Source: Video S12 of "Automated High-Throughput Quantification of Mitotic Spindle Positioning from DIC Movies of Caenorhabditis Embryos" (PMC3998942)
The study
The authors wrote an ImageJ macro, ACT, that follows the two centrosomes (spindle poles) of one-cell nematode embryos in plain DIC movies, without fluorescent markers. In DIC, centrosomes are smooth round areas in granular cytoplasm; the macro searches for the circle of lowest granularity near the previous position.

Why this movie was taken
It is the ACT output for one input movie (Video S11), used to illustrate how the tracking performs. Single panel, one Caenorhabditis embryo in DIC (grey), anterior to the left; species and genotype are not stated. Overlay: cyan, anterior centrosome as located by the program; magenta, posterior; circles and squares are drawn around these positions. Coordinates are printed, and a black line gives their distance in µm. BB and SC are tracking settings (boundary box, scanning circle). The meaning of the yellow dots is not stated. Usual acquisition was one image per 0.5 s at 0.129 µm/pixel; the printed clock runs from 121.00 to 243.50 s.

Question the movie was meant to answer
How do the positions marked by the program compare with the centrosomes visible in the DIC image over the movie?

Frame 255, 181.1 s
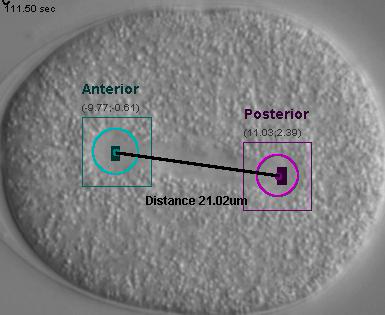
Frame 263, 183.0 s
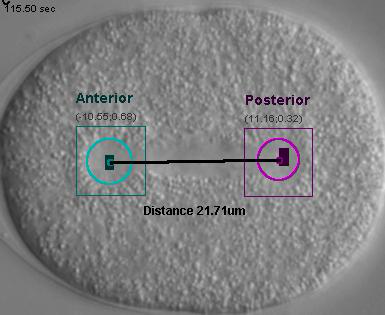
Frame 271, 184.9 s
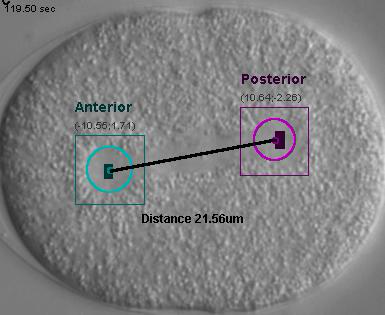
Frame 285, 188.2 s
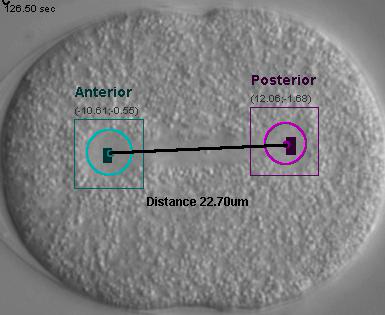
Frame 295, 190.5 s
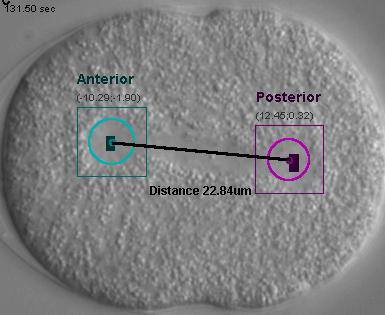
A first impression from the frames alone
Rocking damps on one side only and settles toward a tilted position. Seen: the posterior pole's turning points on one flank stay nearly constant (about 3.1, 2.8, 2.9, then 2.3 µm off axis). On the other side they shrink from 2.5 to 1.2 to 0.7 µm, and the last turn, near 184 s, comes 0.7 µm short of the axis. The anterior pole mirrors this: about 1.7, 1.8, 1.5 and 1.3 µm on its preferred side, against 2.0, 1.1 and then no crossing on the other. The swing centre therefore drifts while amplitude falls, and the spindle parks tilted for about 30 s. Inference: cortical pulling may become laterally unequal, or asymmetric furrowing may shift the cortex and the mechanical centre. A fixed error in the reference axis would give a constant offset, not a drift; whole-embryo rotation could give one.

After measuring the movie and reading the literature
Rocking spindle's swing centre drifts to one side
In one worm embryo the dividing spindle rocks less and less while the centre of its swing slides about one micrometre to one side, leaving it tilted by about five degrees although the cell outline hardly turns; none of four other embryos clearly showed the same steady drift.

When a worm zygote divides, its spindle rocks from side to side as the cortex pulls on its asters. The rocking then fades and the spindle normally ends near the long axis. The first reader noticed that in this embryo the fading looked one-sided and left the spindle tilted.

The cause cannot be settled here. No cortical marker, 3D view or set of same-genotype embryos exists among these movies, and the test across embryos went against a general rule: 0 of 4 others clearly show the steady drift.

The observation itself holds in this embryo. Posterior turning points stay at 3.07, 2.85, 2.97 and 2.43 µm on one flank, but fall from 2.49 to 1.03 to 0.64 µm on the other, and the last turn stops 0.74 µm short of the axis. The anterior pole mirrors this. But damping is not one-sided: the angular swing shrinks from 9.9 to 3.9 degrees while its centre moves from -1.9 to -5.6, and on one flank the two cancel. A drifting centre halves the posterior misfit and improves the anterior less; the error ranges are probably too narrow.

Tracking error is unlikely. The raw movie matches without rotation, and my own tracker agrees within about 0.3 µm and keeps the tilt to about 287 s. It uses the same smoothness cue as ACT, and ACT itself shows the tilt partly relaxing at the end.

Whole-embryo rotation and a wrong axis are effectively excluded: axes change by about one degree, at most two, and the polar body is still. The cell midline moves 0.3 µm in the drift direction, leaving about 1 µm unexplained. Furrow shape and flow inside the cell were not properly tested.

The other embryos do show relatives of the effect. All four end with a mean tilt of 1.5-2.8 degrees, and in two the last turn falls short of the axis; one drifts one way without much damping. Wild type in Figs 1 and 4 also has unequal swings and a late offset.

The source plots this embryo's trace in the movie but does not discuss it. The nearest paper, PMC5071606, already ascribes slow transverse drift in metaphase to unequal force generators; PMC13340844 links final orientation to the pulling-pushing balance. What is left as new is one embryo in which the drift accompanies anaphase rocking. Unequal lateral forces are the likeliest reading, at about 45%; motion out of the plane and furrow shape remain open.

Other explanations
1. Spindle rotation or rocking out of the focal plane, seen in projection: about 25%. For: one plane, and the paper says poles may leave focus during oscillation. Against: both poles stay trackable. Not testable here.
2. Furrow or cell-shape change moves the mechanical centre: about 20%. For: the posterior pole ends about 16 µm from the upper cortex and 20 µm from the lower; midline moves 0.3 µm the same way; the upper furrow looks slightly ahead. Against: the local-midline correction leaves about 1 µm of drift. My masks blunt furrow tips, so the furrow itself is not properly tested.
3. Cytoplasm turning inside a still outline: about 5%; granule flow was not measured.
4. Whole-embryo rotation or wrong axis: about 3%. Axis change about 1 deg, at most 2, against 3.7 deg of centre drift; polar body still. A wrong axis also gives only a constant offset.
5. Tracking artefact: about 2%. ACT runs anterior forward and posterior backward, yet the poles mirror each other and my raw-DIC tracker agrees. My tracker uses the same low-granularity principle, so a bias shared by both remains possible.

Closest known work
Nearest: PMC5071606 (opened, passages). Same: slow transverse drift of the C. elegans one-cell spindle, ascribed to unequal numbers of active force generators above and below the axis; metaphase angle SD 6 deg. Differs: metaphase, usually below 0.5 µm, set aside by filtering. Left as new: the same sort of drift during anaphase rocking, in one embryo.
PMC13340844 (opened, passages). Same: oscillations die down and final orientation depends on pulling/pushing balance; zyg-8 mutants fail to re-centre. Differs: mutant with larger oscillations; untreated embryos end aligned; no swing-centre drift in passages read.
PMC5794175 (opened, passages). Same: anaphase oscillations in many nematode species, by the same laboratory. Differs: no swing-centre analysis in passages read.
PMC4269833 (chiral cortical flow) and PMC12013513 (unilateral furrowing): not opened, search results only; possible causes, not the observation.
PMC3998942: the source, opened.

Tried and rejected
Local-midline correction: drift remains, about 1 µm. Axis by moments and mirror symmetry: change too small. Shell tracking: polar body and speck usable; smooth shell patches registered unreliably and were not used. First segmentation failed on a missing frame, rerun. Anterior midline noisy after 155 s because masks include shell, not relied on; furrow-plane angle too noisy. Idea that the spindle levels out after the clip: not borne out by my tracker. Idea of a general late drift: 0 of 4 others. Six literature searches found no paper on a drifting swing centre, in openings and passages only.

